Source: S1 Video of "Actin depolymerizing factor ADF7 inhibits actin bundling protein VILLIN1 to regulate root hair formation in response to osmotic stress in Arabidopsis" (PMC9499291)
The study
The authors use mutants and overexpression lines of the actin-binding proteins ADF7 and VLN1 to test what these proteins do to actin filaments in Arabidopsis thaliana roots, and how this relates to root hair formation and osmotic stress.

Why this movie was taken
It is the wild-type (Col-0) example for following individual actin filaments; other movies show mutants. It shows living epidermal cells of the root apex (elongation zone). Actin filaments are labelled with fABD2-GFP (green); in the paper's analysis, brighter cables are generally read as thicker bundles, and faint filaments are assumed to be single. Laser scanning confocal, 100x oil objective, 0.5 µm slice, one image every 3 s. Single panel, 5 frames; the printed clock runs from 29 s to 41 s. The blue and red dots are not explained in the text; they probably mark the tracked filament. The white bar is probably 10 µm, as in the matching figure.

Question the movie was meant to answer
How does an individual actin filament in a wild-type root cell behave over these seconds, if it changes at all?

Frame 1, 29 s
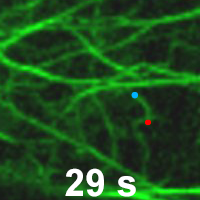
The cortical cytoplasm of this root epidermal cell holds a network of actin filaments, made visible by fABD2-GFP, which binds along filament sides. In plant cells generally, bundles serve as fairly durable tracks for myosin-driven transport, while single filaments turn over within seconds to tens of seconds: they grow fast, mainly at the barbed end, and are largely dismantled by severing. ADF/cofilins promote severing and disassembly, whereas villins such as VLN1 bundle filaments and tend to stabilise them. This wild-type cell has both ADF7 and VLN1, so it gives the baseline for judging the mutants: does one filament grow, shorten, break or join a bundle over the next 12 s?

At this moment the array has both populations. Bright cables, probably thick bundles, run through the cell, converging and splitting, while much fainter strands cross the spaces between them. The marked filament is one of the fine strands, a short, curved piece whose two dots probably mark its ends, one of them close beneath a bundle. It is far dimmer than the bundles, but stands out about one and a half to two times as strongly as the fine strands near it, so it could be one filament lying well in focus or two side by side. Its bend suggests it is not held taut. Other faint strands lie near its far end, so whether it really stops there is uncertain. One frame cannot show which end is barbed, or whether either is growing.

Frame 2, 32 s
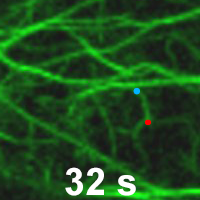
The marked filament persists over these 3 s and straightens, losing about a third of its bend. The dot near the bundle has moved closer to it, now almost touching its edge, while the other has stayed put. If the bar is 10 µm, the ends are about 0.5 µm farther apart, but the length along the curve has risen by only about 0.3 µm, or 5%, which is about the error of placing the dots. Straightening therefore explains part of the shift and slight elongation may explain the rest. Fast barbed-end growth is not happening here: in hypocotyl cells such ends add 1.6–1.8 µm every second [PMC13280191]. Because this end now meets the bundle's edge, where it truly stops is also uncertain. Thermal bending, cytoplasmic flow or a myosin pull could all straighten it; the frames do not separate them.

The fine filaments around it change more. Beside the fixed end, a curved strand is now clearer, and another faint one extends away on the opposite side where only a stub was visible. They may have grown, or moved into the thin optical slice. The thick bundles mostly keep their courses, though one side branch now looks fainter and broken near its tip, consistent with a more durable scaffold beside a mobile fine population. No break is visible in the marked filament.

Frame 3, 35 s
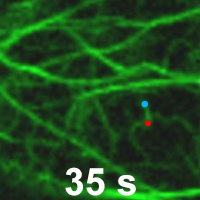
The marked filament now loses length, going from straightening to net shortening: about two-fifths of it disappears in 3 s, all from the end near the bundle, while the other end barely moves. The remaining piece lies along the filament's earlier path, so this looks like loss of polymer rather than the strand sliding or bending away. Subunits may have come off that end, or a cut may have released a piece that dispersed before this image; no gap or loose fragment is visible to decide. ADF7 and other ADFs could drive either route, but the frames do not identify the protein, and the end may also have tilted out of the thin slice.

The bundles persist, though two neighbouring ones below the crossing have partly separated, so the scaffold also rearranges. Several faint strands now fan from the side branch that had looked broken, so its earlier fading may have been movement out of focus rather than disassembly.

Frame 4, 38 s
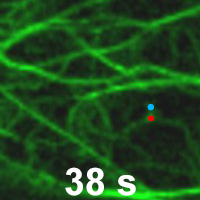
The marked filament keeps shortening: it loses roughly another two-fifths of its remaining length, leaving about a third of what it had at 32 s. Loss in a second consecutive interval makes real disassembly more likely than a brief tilt out of the slice, although the remnant and one of its neighbours are dimmer than before, so some focus loss is possible. Severing or rapid subunit loss, either probably ADF-assisted, would fit; no cut or fragment is visible.

Unlike before, both ends have shifted, and the far end has moved with its neighbours. The faint strands on either side now appear to form one arch through it, so this dot may mark a junction or crossing rather than a free tip. If the bar is 10 µm, the junction moved about 1 µm, mostly toward the bundle, while the other end drew back only about 0.5 µm. The stub may have been carried along with the arch while its tip shrank, but loss at its base would look the same.

The other fine strands are also reshaped, those below the side branch now bowing into loops. Most thick bundles hold their courses, though the two below the crossing draw farther apart.

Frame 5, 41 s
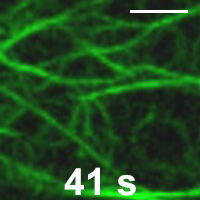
The marked filament is not fully dismantled: its dots are gone, but a stub of about 2 µm still rises from the junction, if the bar is 10 µm. Its base is bright and its outer half has dimmed to roughly half the strength of the 38 s stub, yet stands above background. The authors' marking therefore ends before the polymer visibly does, and shortening has slowed or paused while the outer part thins or leaves the slice.

Between 32 and 38 s the filament lost about 4 µm, over 200 subunits per second. In hypocotyl cells pointed ends shrink at about 0.2 µm/s [PMC13280191], and cofilin with cyclase-associated protein removes about 44 subunits per second in vitro [PMC6876572], so subunit loss from one end alone is hard to reconcile with this pace. Severing would be faster, but no cut was resolved. In a companion wild-type movie of severing, also imaged every 3 s, gaps and fragments stay visible for at least 6 s. The mechanism stays open.

The arch is also interrupted: one limb is now separated from the junction by a gap, while the other stays attached but ends short. Breakage or defocus could explain this.

Below the side branch, the loops have opened into three straighter strands, so these filaments reshape without vanishing. Most thick bundles keep their courses, consistent with villin-type stabilisation, although this movie cannot assign roles to VLN1 or ADF7.

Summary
In this wild-type root epidermal cell, a persistent scaffold of bundles coexists with fine filaments that reshape or shorten within seconds. The marked strand, a single filament or at most a few, partly straightened from 29 to 32 s with at most slight lengthening (about 0.3 µm, near the measuring error). If the bar is 10 µm, it then shortened from about 5.8 µm to 3.4 µm at 35 s and 2.0 µm at 38 s. The first loss came from the end nearest the bundle; in the second, both ends moved and the losing end is less certain. By 41 s its markers were gone, but a stub of about 2 µm remained, dim in its outer half. Averaged over 32–38 s, the loss was about 0.6 µm/s, roughly three times the pointed-end shrinkage reported for hypocotyl cells (about 0.2 µm/s) [PMC13280191]. Severing, probably ADF-assisted, could be that fast, but no cut or fragment was resolved. Most bundles kept their courses, but two neighbours moved steadily apart after 32 s. Fine strands beside them went from a fan (35 s) to loops (38 s) to straighter strands (41 s). In other work, villins stabilise bundles and ADFs speed filament turnover, which fits this contrast without proving it.

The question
The movie answers it partly. The marked filament does change: it straightens without clear growth (29 to 32 s), shortens by about two-thirds (32, 35 and 38 s), then persists as a dimming stub (41 s). The 32–38 s frames are the strongest evidence, because the remainder at 35 s lies along the earlier path and the loss continues at 38 s. The mechanism stays open. The pace argues against simple loss from one end, yet a companion wild-type severing movie at the same 3 s interval shows gaps and fragments lasting at least 6 s, and none appear here. A thin slice could also hide a tilting filament. One end meets a bundle and the other may be a junction, so full length is uncertain. In the companion *adf7-2* movie labelled as depolymerization, the marked filament shortened at about 0.16 µm/s over 24 s, assuming the same scale. That is in the direction expected if ADF7 speeds disassembly, but one filament per genotype cannot establish it or give a typical wild-type rate.

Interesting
1. The filament shortened toward its contact with neighbouring strands, and the last stub remained there. This contact could be an Arp2/3 branch or a crosslink protecting that end, or just a crossing. I have low confidence in any of these. Faster imaging by variable-angle epifluorescence in wild type and Arp2/3 mutants, with a branch marker, would test it.

2. Fine strands beneath the side branch formed a fan, loops and straighter strands while staying close to the same bundle region (35–41 s). They may be tethered there and moved by myosin or cytoplasmic flow. I am fairly confident of the reshaping, but not that the same strands persist. Rapid volume imaging with organelle tracking, in wild type and myosin XI mutants, would help.

3. Two adjoining bundles moved apart, from about 0.9 µm between their axes at 32 s to 1.7 µm at 35 s and about 2.4 µm at 41 s, measured at one place along them. This could be unzipping as crosslinks turn over, or one bundle being pulled or shifting in depth. I am fairly confident of the separation, less of unzipping. Volume imaging with tagged VLN1, plus separation rates in *vln1* mutants, would distinguish them.

